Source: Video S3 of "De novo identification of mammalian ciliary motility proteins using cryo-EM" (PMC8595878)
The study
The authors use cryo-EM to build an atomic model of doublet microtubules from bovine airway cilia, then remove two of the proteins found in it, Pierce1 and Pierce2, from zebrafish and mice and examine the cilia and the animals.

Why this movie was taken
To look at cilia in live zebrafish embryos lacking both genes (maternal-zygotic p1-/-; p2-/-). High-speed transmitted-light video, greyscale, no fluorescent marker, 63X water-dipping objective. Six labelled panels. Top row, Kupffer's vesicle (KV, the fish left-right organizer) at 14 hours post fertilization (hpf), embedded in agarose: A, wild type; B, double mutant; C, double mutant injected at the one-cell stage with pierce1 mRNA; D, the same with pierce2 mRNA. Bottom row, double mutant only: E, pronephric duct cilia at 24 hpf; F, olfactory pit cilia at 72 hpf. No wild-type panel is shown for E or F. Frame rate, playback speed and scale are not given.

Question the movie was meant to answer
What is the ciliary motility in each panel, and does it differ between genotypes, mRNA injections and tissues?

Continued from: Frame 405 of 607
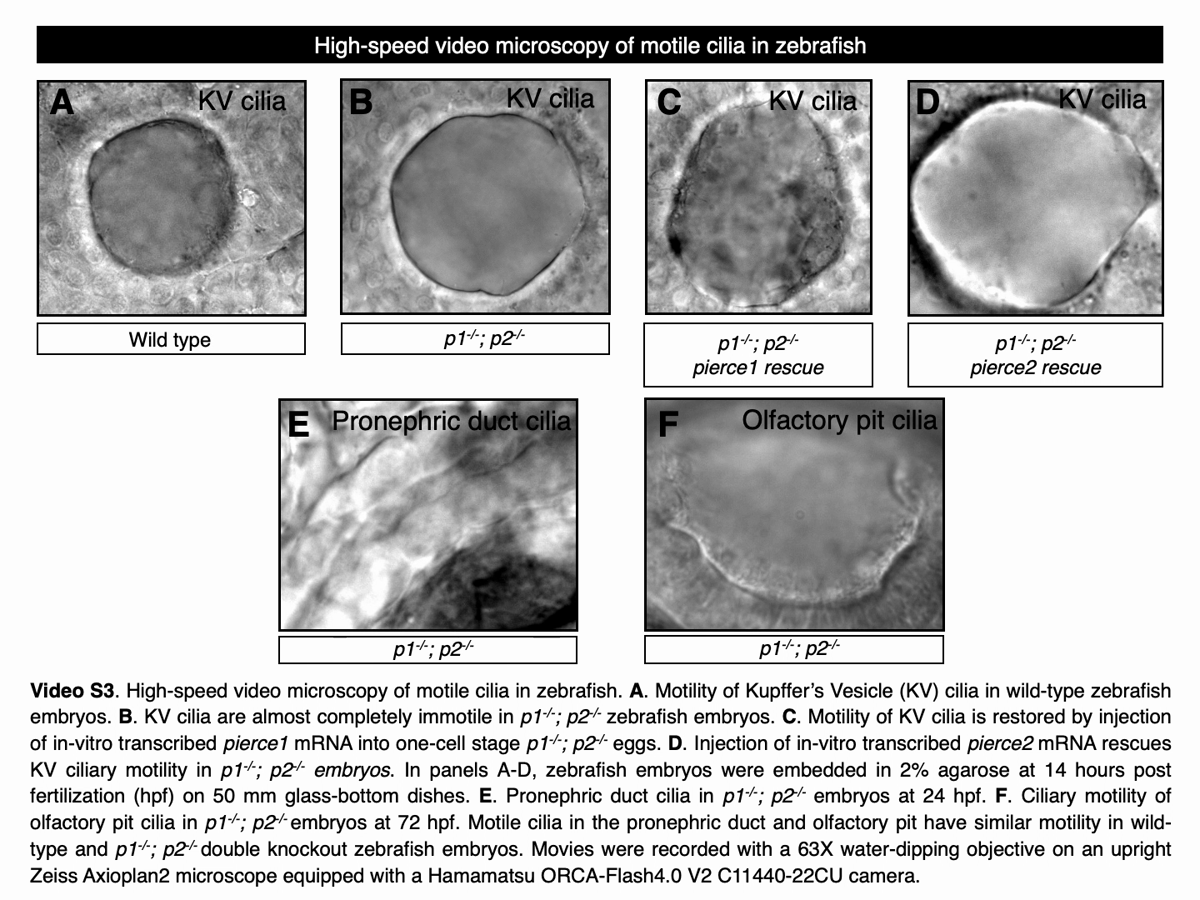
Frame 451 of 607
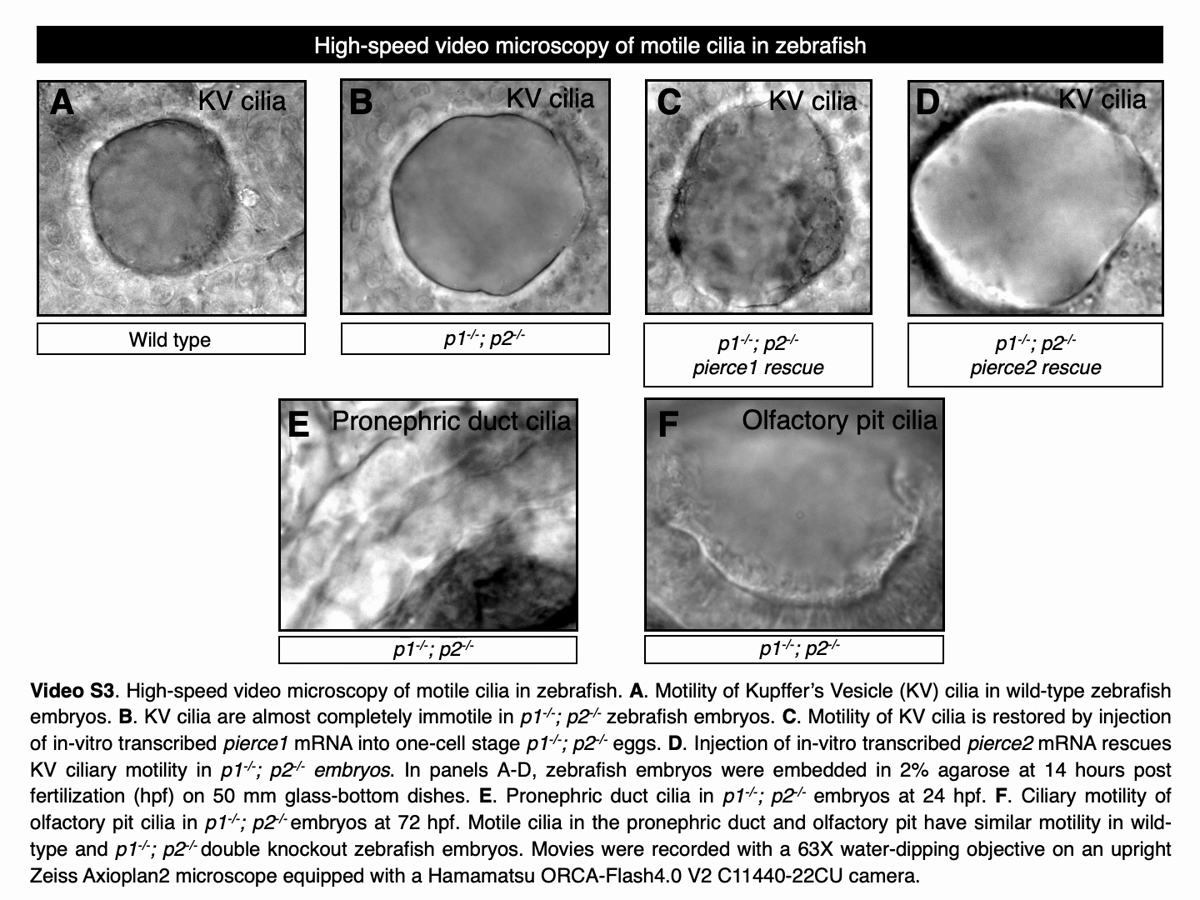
The wild-type vesicle's cilia rotate as steadily as at the start, each returning to the same posture about every 14–16 frames, with no sign of tiring. The particle that had drifted inward now moves only slowly, probably because it has left the fast flow near the cilia or moved out of the focal plane.

In the uninjected mutant, the cilium that had just swept out drifts slowly back toward the wall, and its neighbour remains a fixed dot. Cilia are present in this focal plane, so their near-stillness is not merely a lack of cilia in focus: they reach into the lumen but do not circle at the wild-type pace.

Both mRNA-injected vesicles, the mutant duct and the mutant olfactory pit show their earlier footage again, with rescued cilia circling and duct and olfactory cilia beating. That repeats the tissue difference without testing it afresh.

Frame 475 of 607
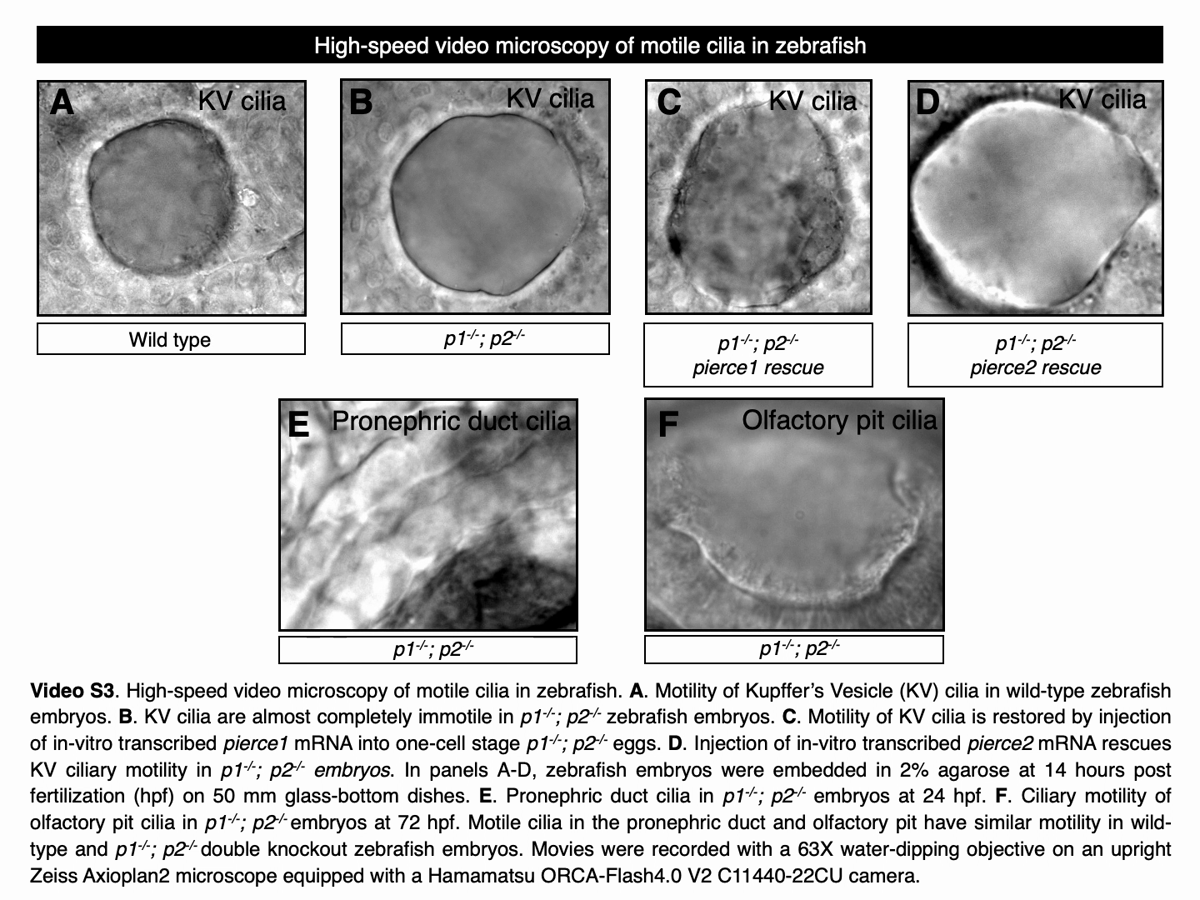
The difference between wild-type and mutant organizer holds. Wild-type cilia complete one to two more turns, while the mutant's one moving cilium barely shifts along the wall and its neighbour stays a fixed dot.

The mutant duct cilia are seen beating again in repeated footage, as a quick flicker along the whole length of lumen in view and not in a single line; the olfactory cilia likewise. A difference in docking supports could explain why they keep working. Other work gives a parallel: mouse node cilia lacking CFAP53 lose their outer dynein arms and are immotile, whereas tracheal cilia keep most arms and still beat, abnormally [PMC7817014]. Duct and olfactory cilia probably have comparable backup for holding dynein without Pierce proteins, though the movie shows no arms.

The repeated *pierce1* and *pierce2* clips again show circling cilia.

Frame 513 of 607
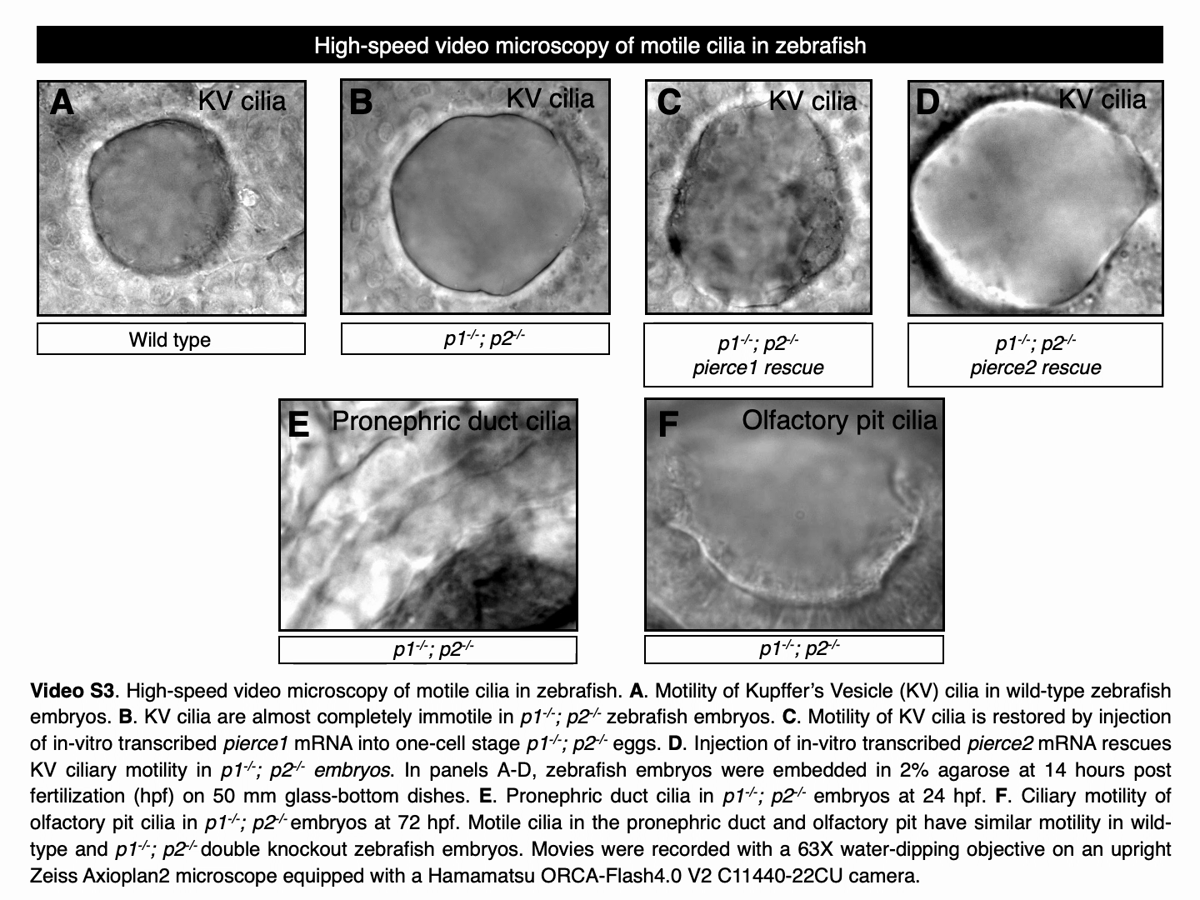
Wild-type organizer cilia keep rotating through two or three more cycles, with the same small fans at the same places on the wall. The lumen particle creeps on very slowly. In the mutant, the moving cilium edges along the wall toward the end of its loop, taking far longer over the return than over the outward sweep, and its neighbour is still.

The unequal speeds of this loop argue against a normal rotation that has simply been slowed down. Intermittent motor activity could do this, as could a slack cilium pushed by residual flow or by the embryo's small movements. The movie cannot separate these.

The mutant olfactory pit and duct and both rescued vesicles repeat earlier beating. In the pit the movement lies over one side wall, the floor and the lower part of the other wall, while the curved flap at the lip keeps its shape, so nothing there collapses or flattens.

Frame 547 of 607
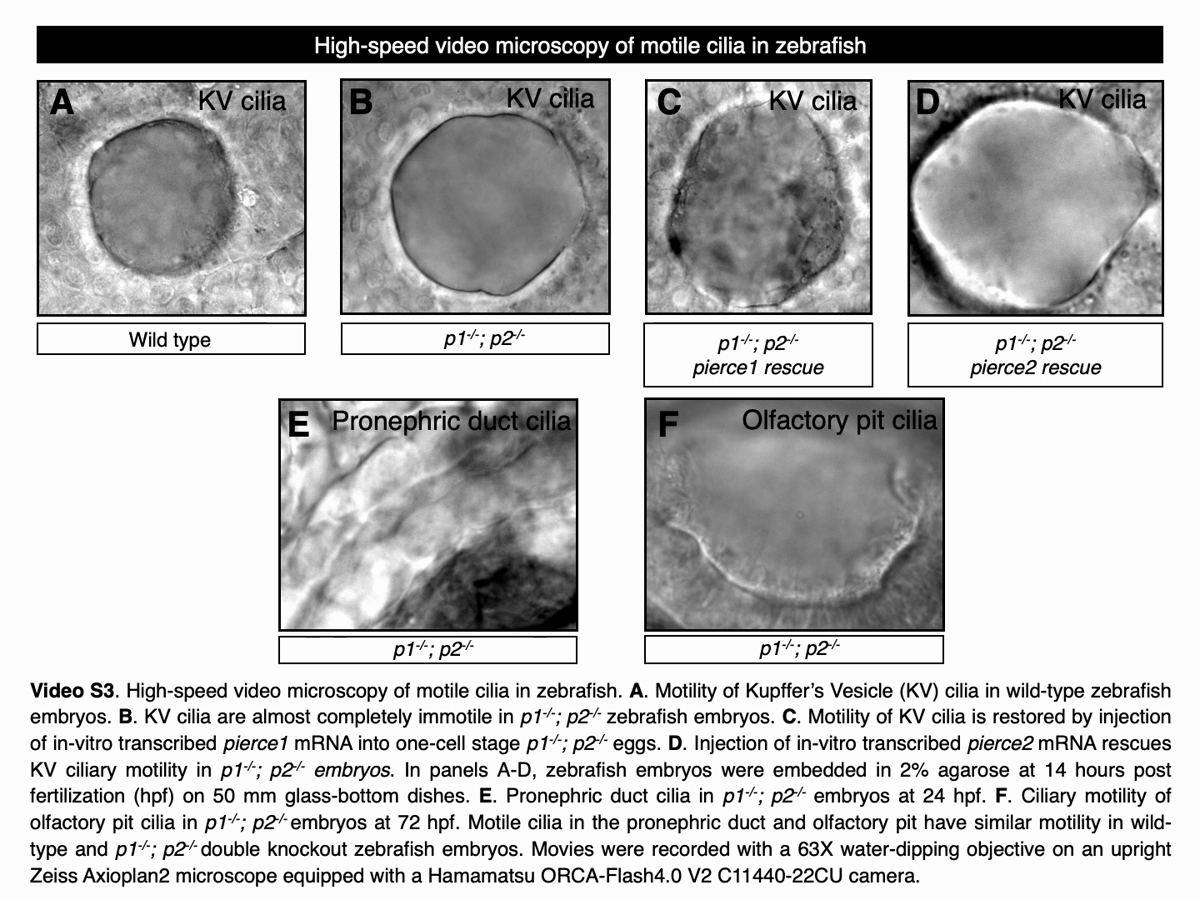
The mutant vesicle's slow cilium reaches the wall and is lost against it, ending a loop of roughly 150 frames. Late in this interval, near frame 540, its long-still neighbour starts to swing toward the wall. Both mutant cilia can therefore still move, but rarely and slowly, in line with the caption's "almost completely immotile" rather than total paralysis. Wild-type cilia complete about two more turns.

Other work in mice links *Pierce1* loss to severe left-right defects with normally shaped node cilia [PMC4917697], which fits an organizer whose cilia form but do not move properly.

The mutant olfactory pit and duct and the two rescued vesicles repeat earlier footage of beating cilia. The curved flap at the olfactory lip only trembles with the tissue around it.

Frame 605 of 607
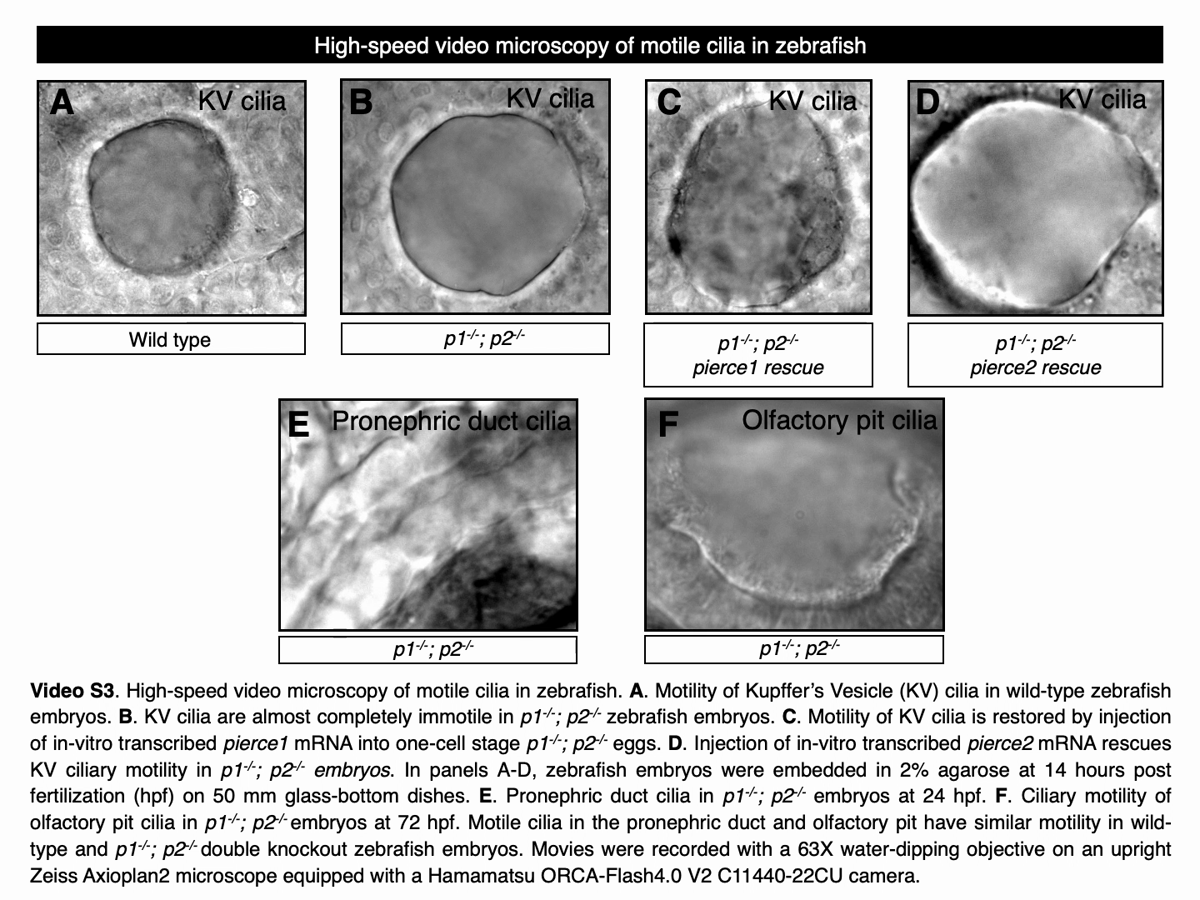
The mutant organizer ends with isolated, slow movements. The long-still cilium finishes a single swing to the wall by about frame 565, and the other begins to shift away from the wall again near frame 590. Neither repeats within the time in which a wild-type cilium turns three or four times. Wild-type cilia keep their regular rotation to the end.

The repeated clips again show circling cilia in both mRNA-injected vesicles and quick beating in the mutant duct and olfactory pit. Taken together, the double mutant's organizer cilia have lost regular rotation, either mRNA restores it in the cilia shown, and two other tissues keep beating without both proteins. The two proteins can therefore probably substitute for each other, plausibly in stabilising dynein docking, while duct and olfactory cilia rely on other supports. Whether injected mRNA restores every cilium, or the normal beat frequency, cannot be read without frame rates and counts.

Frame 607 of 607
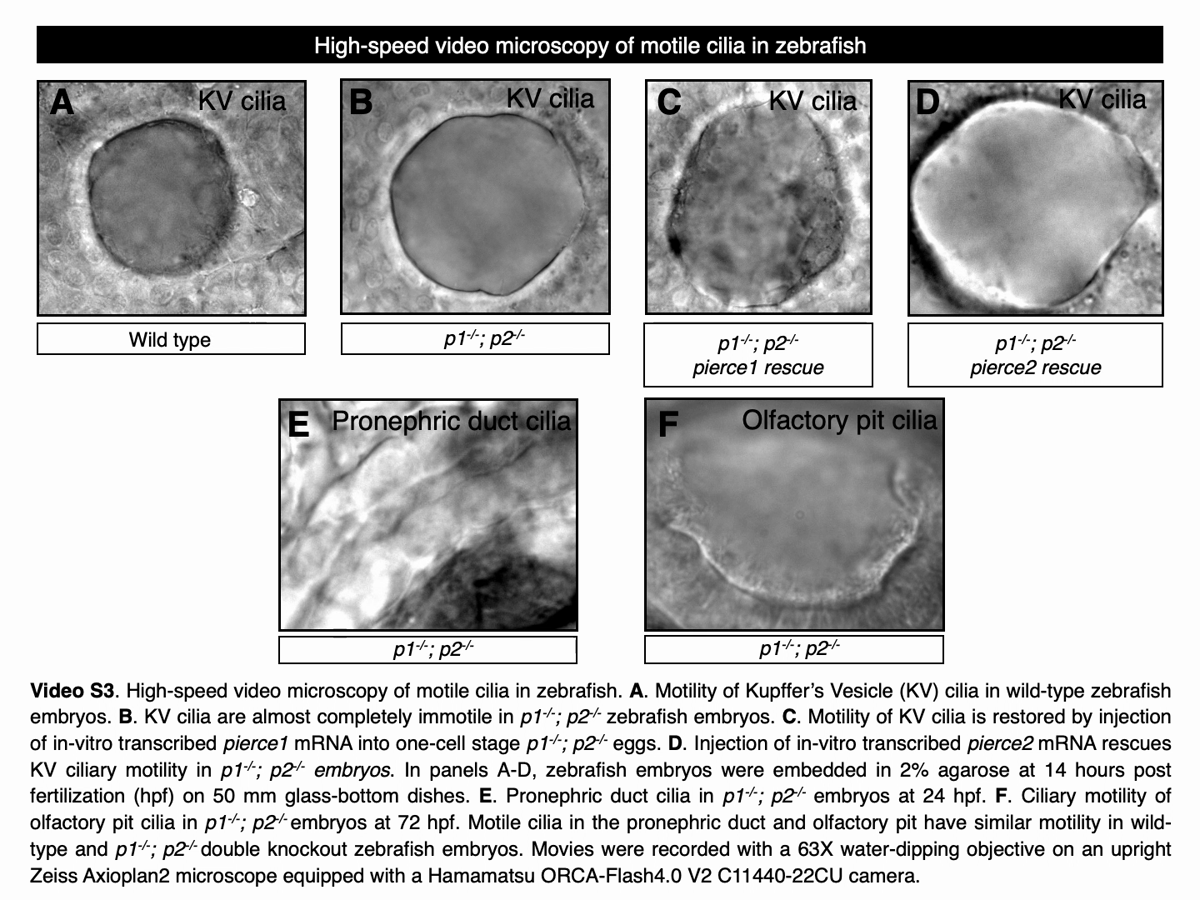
No tissue changes its activity here. The wild-type and uninjected mutant vesicles jump back to their appearance at frame 1 as their clips start again, so the softening of the wild-type lumen and any shift of the mutant wall are not biological. The other four panels are still partway through their second showing.

Across the movie, wild-type organizer cilia rotate steadily, mutant ones move only rarely and slowly, and either mRNA brings rotation back, while mutant duct and olfactory cilia beat throughout. The frames therefore support the authors' caption on near-immotility and rescue. They cannot confirm that duct and olfactory motility is similar to wild type, because no control for these tissues is shown. Dependence on Pierce proteins, probably for dynein docking, thus seems greatest in the left-right organizer.

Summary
Motile cilia bend when dynein arms slide neighbouring doublet microtubules. Pierce1 and Pierce2 lie inside the doublet, probably near outer-arm docking sites. In Kupffer's vesicle, rotating cilia drive the flow that sets left-right asymmetry; duct and olfactory cilia move fluid over their epithelia.

All four vesicles are inflated. In wild type, about a dozen visible cilia rotate throughout, roughly every 14–16 frames, and a small particle drifts along the wall and inward, probably carried by flow. In the double mutant, one cilium tip sweeps out slowly and irregularly (about frames 25–40, 225–242 and 363–380), and a straight neighbour hardly moves until a single swing at 540–565. Cilia circle in both the *pierce1*- and *pierce2*-injected vesicles, at about 9–14 frames per turn in those followed, and a particle also drifts with *pierce2*.

In the mutant olfactory pit, cilia beat over one side wall, the floor and the lower opposite wall; a curved flap at the lip is not ciliary. In the mutant duct, cilia flicker along the lumen roughly every six or seven frames, or faster, since alternate frames were read. Both mRNA-injected vesicles, the duct and the pit restart at frame 405, so later frames there repeat earlier ones; wild type and mutant vesicle restart at the last frame.

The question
Motility differs clearly between genotypes in the organizer. Wild-type cilia rotate; double-mutant cilia are nearly immotile, with rare movements several-fold slower than a wild-type turn; either mRNA alone restores rotation in the cilia shown. Mutant duct and olfactory cilia beat throughout, so the need for Pierce proteins depends on tissue.

Limits remain. Frame rates are unknown, and the mutant vesicle clip repeats images, so frequencies cannot be given in hertz or compared exactly between panels. Each condition is one embryo and one focal plane. No wild-type duct or pit is shown, so the caption's "similar motility" there cannot be tested.

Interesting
1. The defect spares some cilia. Mouse CFAP53 loss gives a similar split: node cilia lose outer dynein arms and stop, while tracheal cilia keep most arms and still beat [PMC7817014]. Duct and olfactory cilia may hold dynein by other docking proteins. My confidence is moderate. Staining outer-arm dynein in mutant vesicle, duct and pit would test this.

2. Beating is not necessarily normal. In the same study, the caption of the mouse tracheal movie reports reduced amplitude or stiff strokes in single *Pierce1* and *Pierce2* mutants. Mutant duct and pit cilia could hide a similar change. My confidence is low to moderate. Matched wild-type recordings, scored for amplitude and bead transport, would show it.

3. The mutant vesicle's cilium moves in uneven loops, with quick sweeps and long returns. This could be weak, intermittent motor activity or passive motion in residual flow. My confidence in the slow loops is high, in the cause low. Tracking beads beside such cilia, and comparing with mutants lacking outer arms altogether, would separate the two.

4. The double-mutant vesicle has a wide lumen although its cilia barely move, so inflation probably depends on fluid secretion, as CFTR work suggests [PMC4728361], rather than on beating. I am fairly sure the lumen opens, but not that its size is normal. Measuring lumen volume in mutant and wild-type siblings would test this.

